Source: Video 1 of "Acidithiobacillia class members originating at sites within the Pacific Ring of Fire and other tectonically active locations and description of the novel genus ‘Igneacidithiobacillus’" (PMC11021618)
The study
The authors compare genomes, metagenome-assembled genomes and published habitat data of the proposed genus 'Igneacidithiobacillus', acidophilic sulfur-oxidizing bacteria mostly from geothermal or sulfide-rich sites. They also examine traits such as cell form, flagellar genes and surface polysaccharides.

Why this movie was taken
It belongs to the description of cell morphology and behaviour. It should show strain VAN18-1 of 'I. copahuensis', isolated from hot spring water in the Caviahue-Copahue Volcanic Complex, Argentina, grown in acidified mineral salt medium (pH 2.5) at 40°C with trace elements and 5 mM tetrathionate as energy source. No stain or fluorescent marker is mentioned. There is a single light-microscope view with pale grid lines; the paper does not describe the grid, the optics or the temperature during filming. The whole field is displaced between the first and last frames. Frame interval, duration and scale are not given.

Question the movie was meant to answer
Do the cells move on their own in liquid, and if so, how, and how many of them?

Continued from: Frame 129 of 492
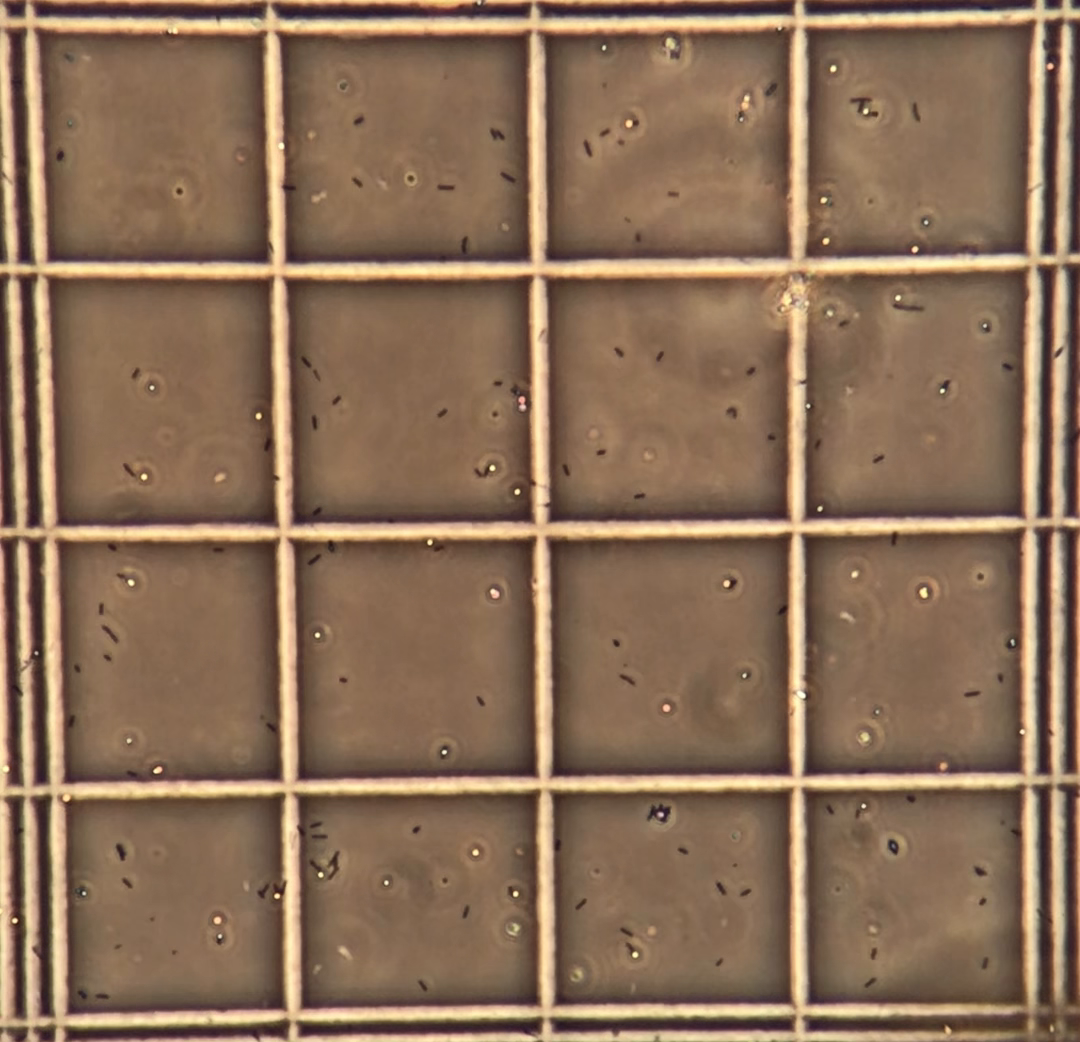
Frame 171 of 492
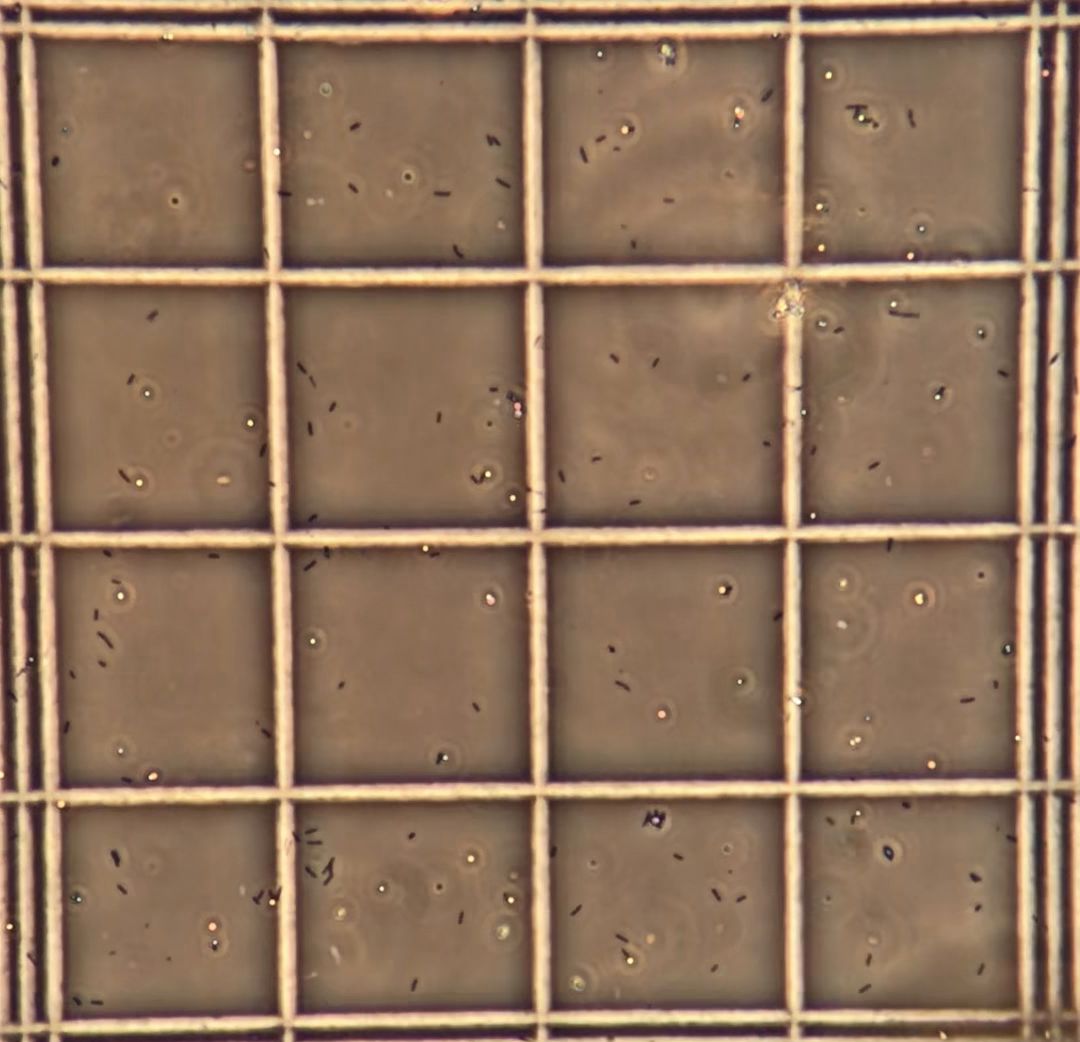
The swimmers keep circling. The curved cell makes one more full clockwise turn in the second row's third column and then slides onto the fourth-column grid line, where its outline can be made out against the line at the end. It has not swum off or risen out of focus.

The fast rod that left the top row's second square comes over the corner of the second row, crosses the line into the first square and sweeps clockwise past below the parked cell there, then up to a spot several cell lengths above it. It covers about eighteen cell lengths in some thirty frames. A second cell circling in the same sense, at more than twice the pace and far from the first, argues against a local eddy and for swimming beside a surface.

The second-row rod turns nearly one full circle clockwise in place. It only wavered at first, so a motor that starts and stops on a tether now explains it better than thermal rotation. The low bottom-row rod moves in fits, by about half a turn. Nearly all other sharp cells stay parked, so swimming still involves only a few cells at a time.

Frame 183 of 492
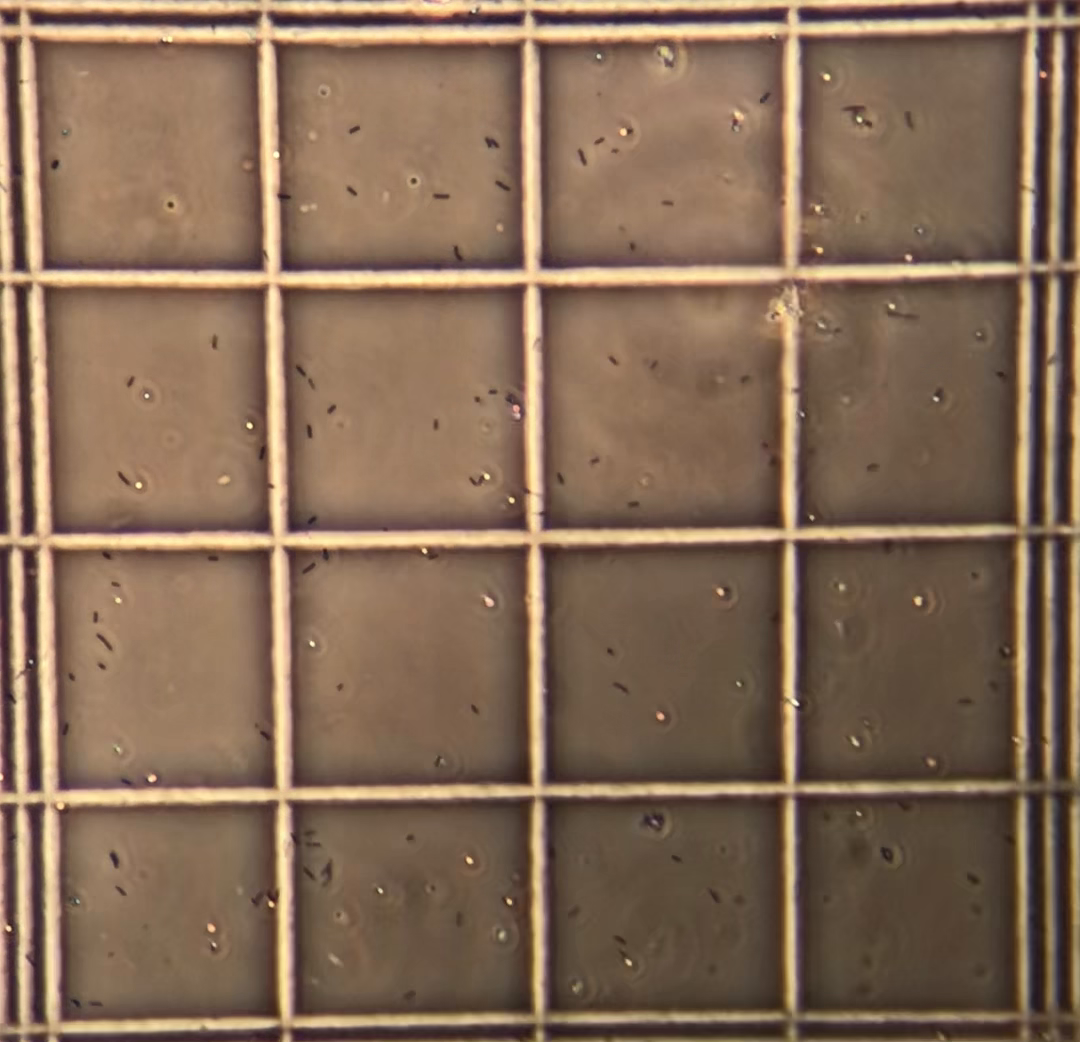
The swimmer in the second row's first square runs on. This rod covers about six cell lengths toward the second column in steady steps, while the parked cell below it and nearby particles hold their places. Its path first keeps level and then dips toward the lower grid line, and its body swings from oblique to nearly upright, pointing along the new heading. Since it had climbed before this, the whole track bends clockwise, the same sense as the curved cell's loops. That favours counter-rotation of body and flagellum near a surface, though no flagellum is visible.

The curved cell travels down along the fourth-column line and comes out again beside its parked neighbour, so it is still on its circle. Beside the cluster in the second row's second square, a dark body comes into view and begins to move away.

The second-row rod makes about half a clockwise turn in place. The low bottom-row rod swings the other way for more than a third of a turn, its first clear reversal, as a motor that can switch direction might do. Cells toward the lower right fade with uneven lighting and focus, so their disappearance there cannot be counted as departure. Most others remain parked.

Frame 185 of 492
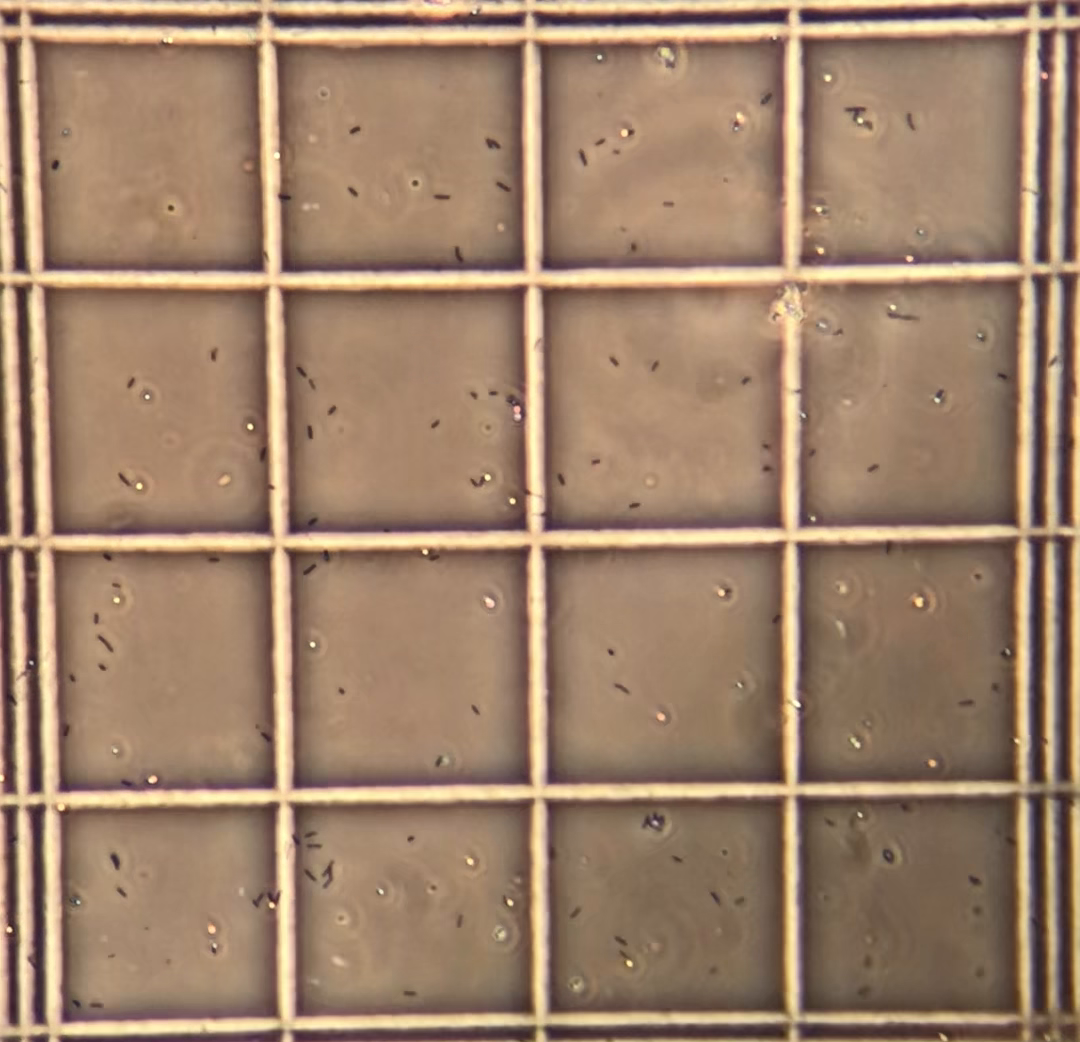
The swimmer in the second row's first square keeps running. It drops a little under one cell length toward the lower grid line, in two similar steps, while the parked cell and bright particle beside it stay put. Its body stays nearly upright along that heading, as expected if a flagellum is pushing it lengthwise, and the unbroken descent continues the clockwise-bending track. Settling alone would not explain the earlier sideways run.

The second-row rod in the second column swings from nearly upright to oblique without leaving its place, a further step of its one-way rotation. The dark body beside the cluster in that square shifts by about half a cell length, continuing its slow departure; over so short a time this alone would not prove swimming.

Cells toward the lower right become clear again at their former places as lighting and focus recover, confirming that they had faded from view rather than departed. Most sharp cells remain parked.

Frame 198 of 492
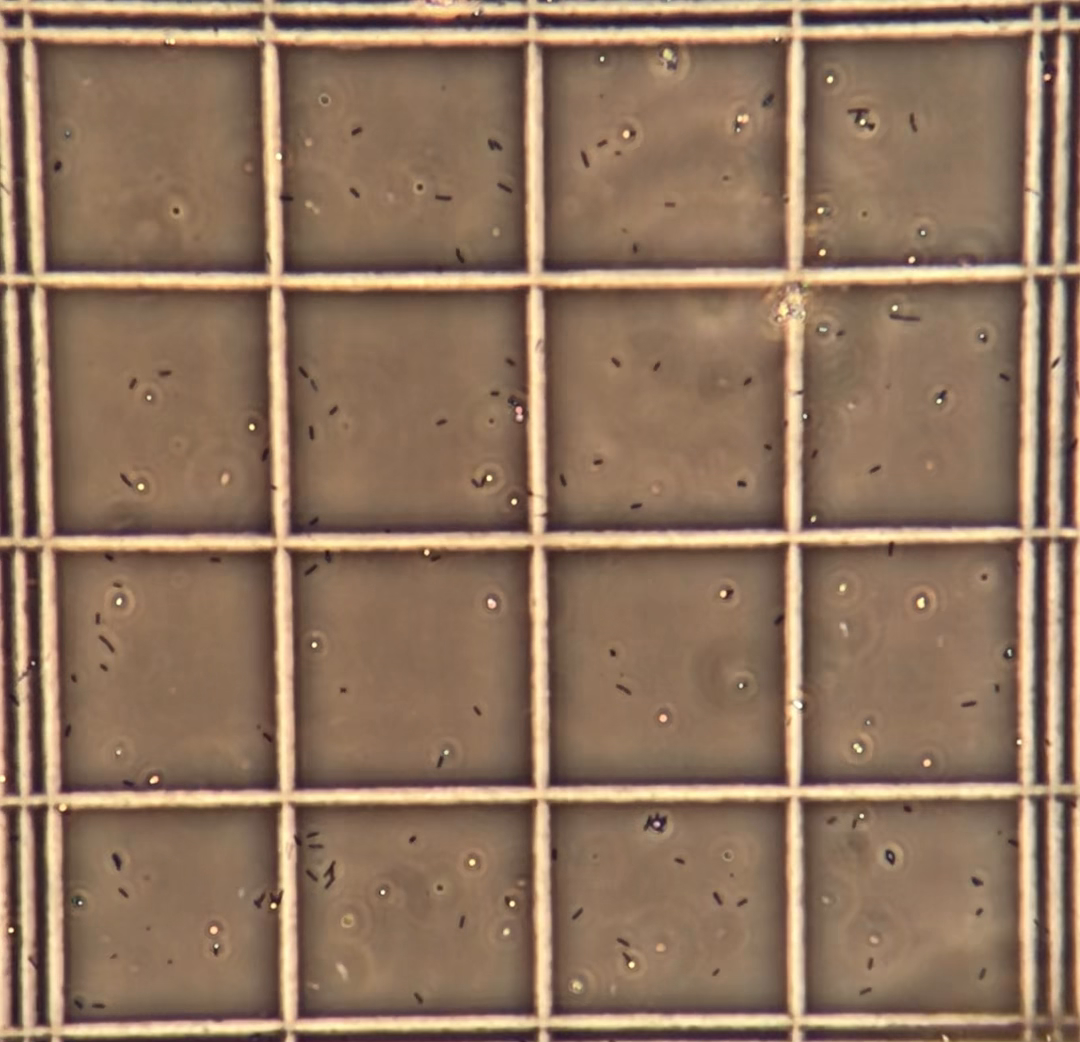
The swimmer in the second row's first square curves back toward where its run began, so its track closes a clockwise circle. Its descent bends into a run away from the second column, about four cell lengths in total, ending just beside the parked cell it passed before. Its body swings from upright to nearly level, staying roughly aligned with its heading. Since that parked cell and the adjacent particle do not move, this strengthens the case for flagellar swimming beside a surface.

The curved cell has left the fourth-column line and moves about two cell lengths into the second row's third square, low along its old circle, while its parked neighbour stays put. It is the first swimmer again, not a new one. In the second square, the dark body that left the cluster now swims as a rod: it climbs away, turns clockwise, and has gone about five cell lengths. A cell that sat beside parked ones can therefore take off.

The low bottom-row rod resumes its clockwise turning, by more than half a circle, and the second-row rod does the same; most other cells remain parked.

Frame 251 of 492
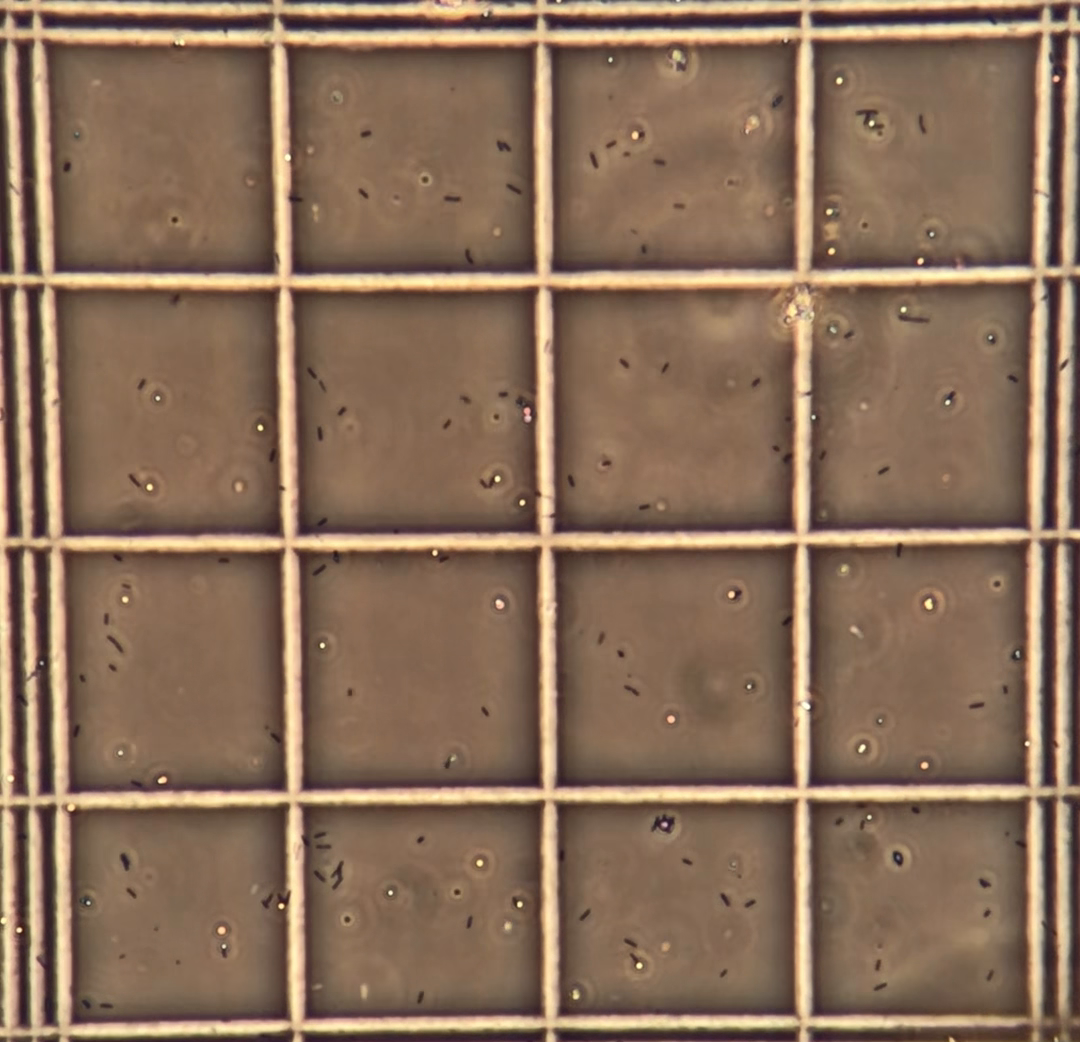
Circling is now the rule among the swimmers. The rod in the second row's first square completes one and a third more clockwise turns in a single unbroken track of about twenty-four cell lengths, while the parked cell holds its place. This is sustained propulsion, about half a cell length per frame.

The curved cell draws another clockwise loop in the third square, passes behind the fourth-column line and reappears beside its stationary neighbour. In the second square, the rod that left the cluster sweeps nearly a full clockwise circle of about twenty-five cell lengths. Newcomers behave alike: a rod in the third row's third square makes almost one full turn, a rod in the top row's third square starts a slower arc, and another runs down from the top row's first square into the second row and hooks clockwise. Six loops or arcs of one sense in different squares, with particles between them at rest, cannot come from one eddy. They fit counter-rotation of body and flagellum beside a common surface.

The low bottom-row rod makes about two clockwise turns in place, and the second-row rod nearly one. Most cells stay parked, so the free fraction remains small while its members change.

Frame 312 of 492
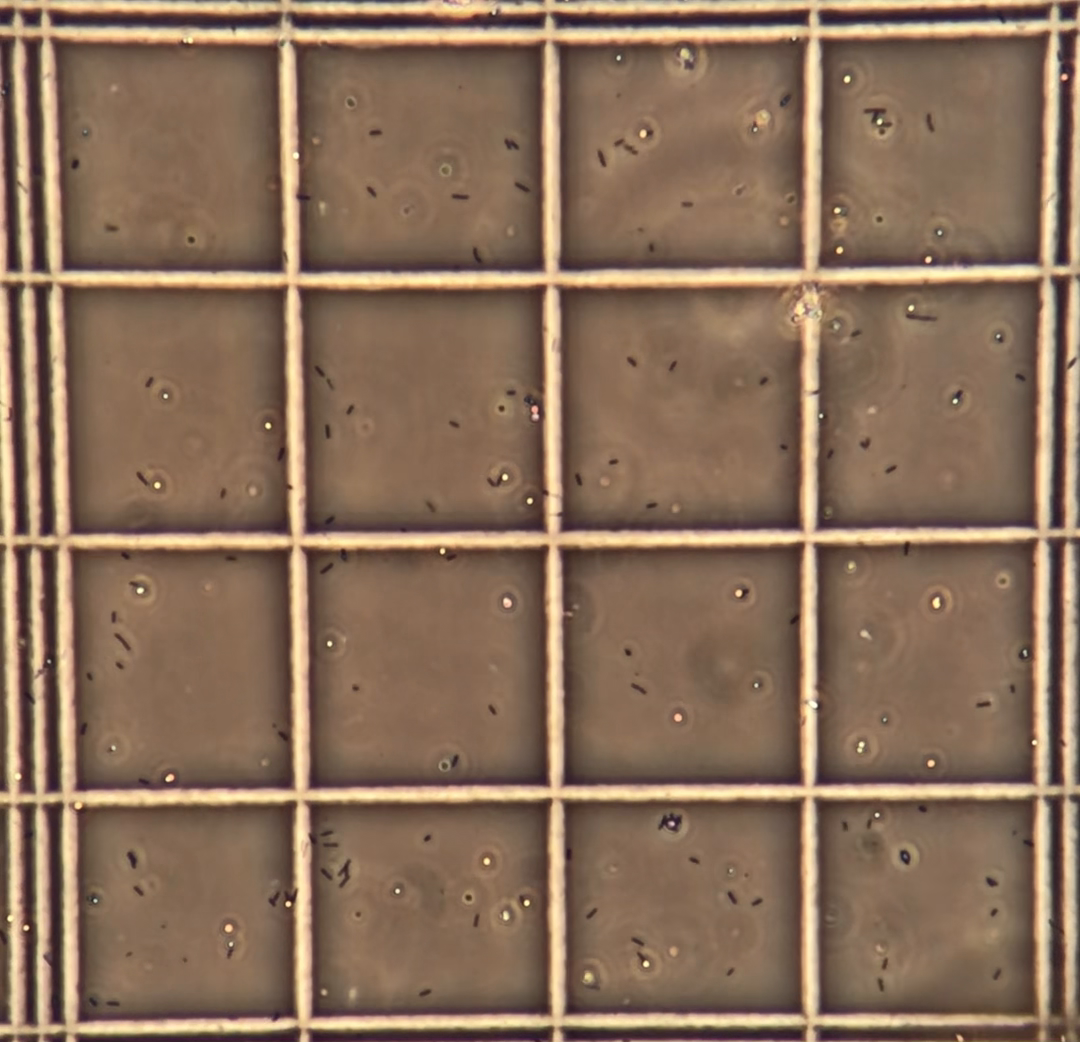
Several cells swim on long paths at once. The rod in the second row's first square makes another clockwise turn, then breaks out of its circle, passes below the parked cell and leaves across the first-column edge near the upper line, some twenty-seven cell lengths in all. In the second square, the rod that left the cluster draws a second, wider clockwise loop and reaches the third-column line. The rod from the third row's third square leaves its loop and runs about fourteen cell lengths up into the second row, and one in the bottom row's second square crosses nineteen, almost straight. A run can therefore loosen from a circle into a line, as expected when a cell moves away from the glass or changes its tilt, though depth is not measured here.

The curved cell passes behind the fourth-column line and out on the other side, where it turns clockwise beside new neighbours; its old companion remains. A rod also descends low in the second row's first square, and a round particle in the square above drifts only one to two cell lengths, showing how slow passive movement is here.

The low bottom-row rod makes about two clockwise turns in place, while the second-row rod has nearly stopped turning. Most cells remain parked.

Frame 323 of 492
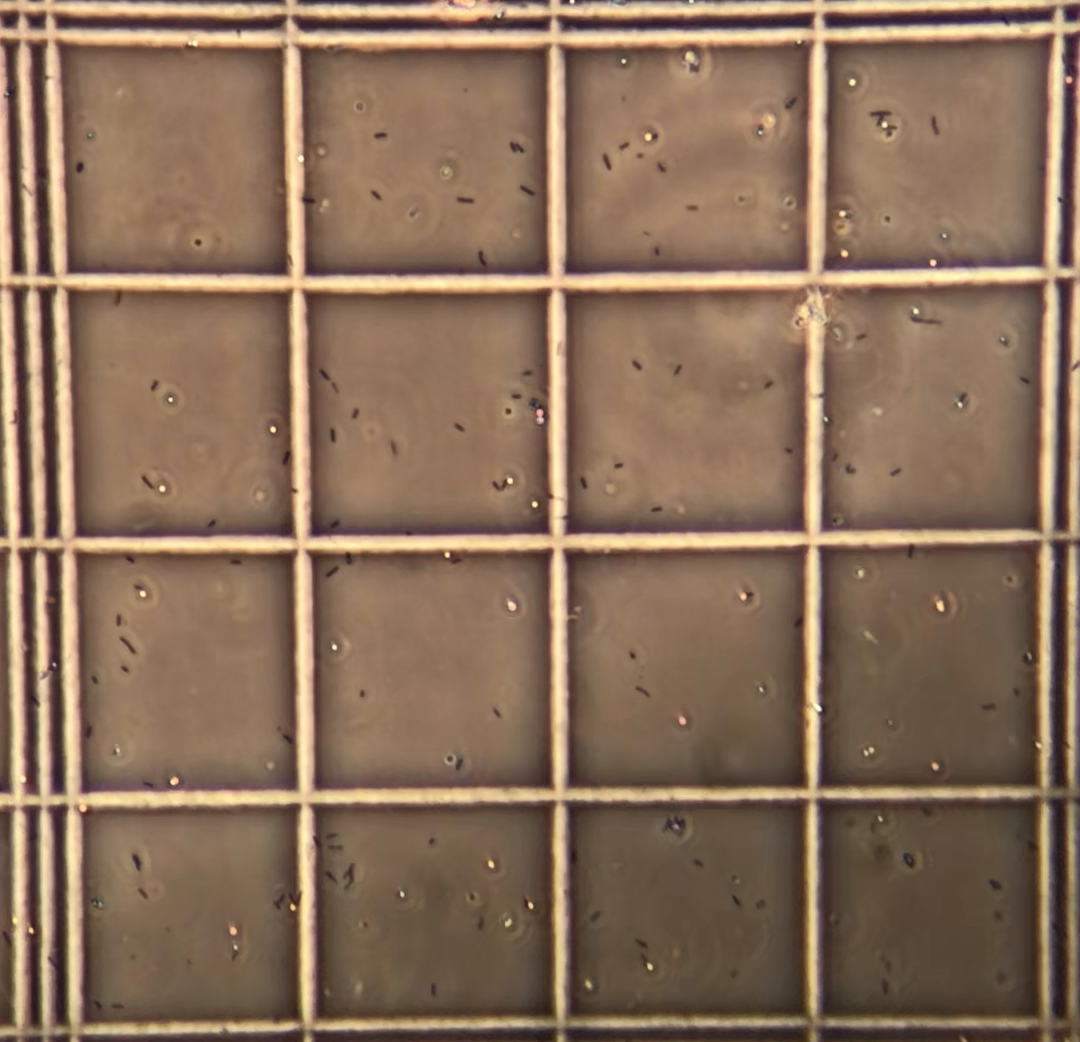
Several free cells travel at once, each on its own heading, which a single stream would not produce. The clearest is a rod low in the second row's second square: it runs in steady steps for nearly six cell lengths, up and toward the first column, while the parked rods around it hold their places. In the first square, the low rod descends about two cell lengths toward the lower grid line. In the fourth column, the curved cell, which came over from the third, moves about two cell lengths down and back toward it, turning clockwise. The rod circling in the top row's third square goes on with its arc. Flagellar swimming best explains these runs.

A rod in the top row's first square crosses the lower grid line into the second row, bending clockwise, about six cell lengths in all. The rod that looped in the second square comes back from the third-column line above the cluster.

The low bottom-row rod turns a third of a circle clockwise in place. Cells toward the lower right fade with the lighting, so they cannot be counted as leaving. Most others remain parked.

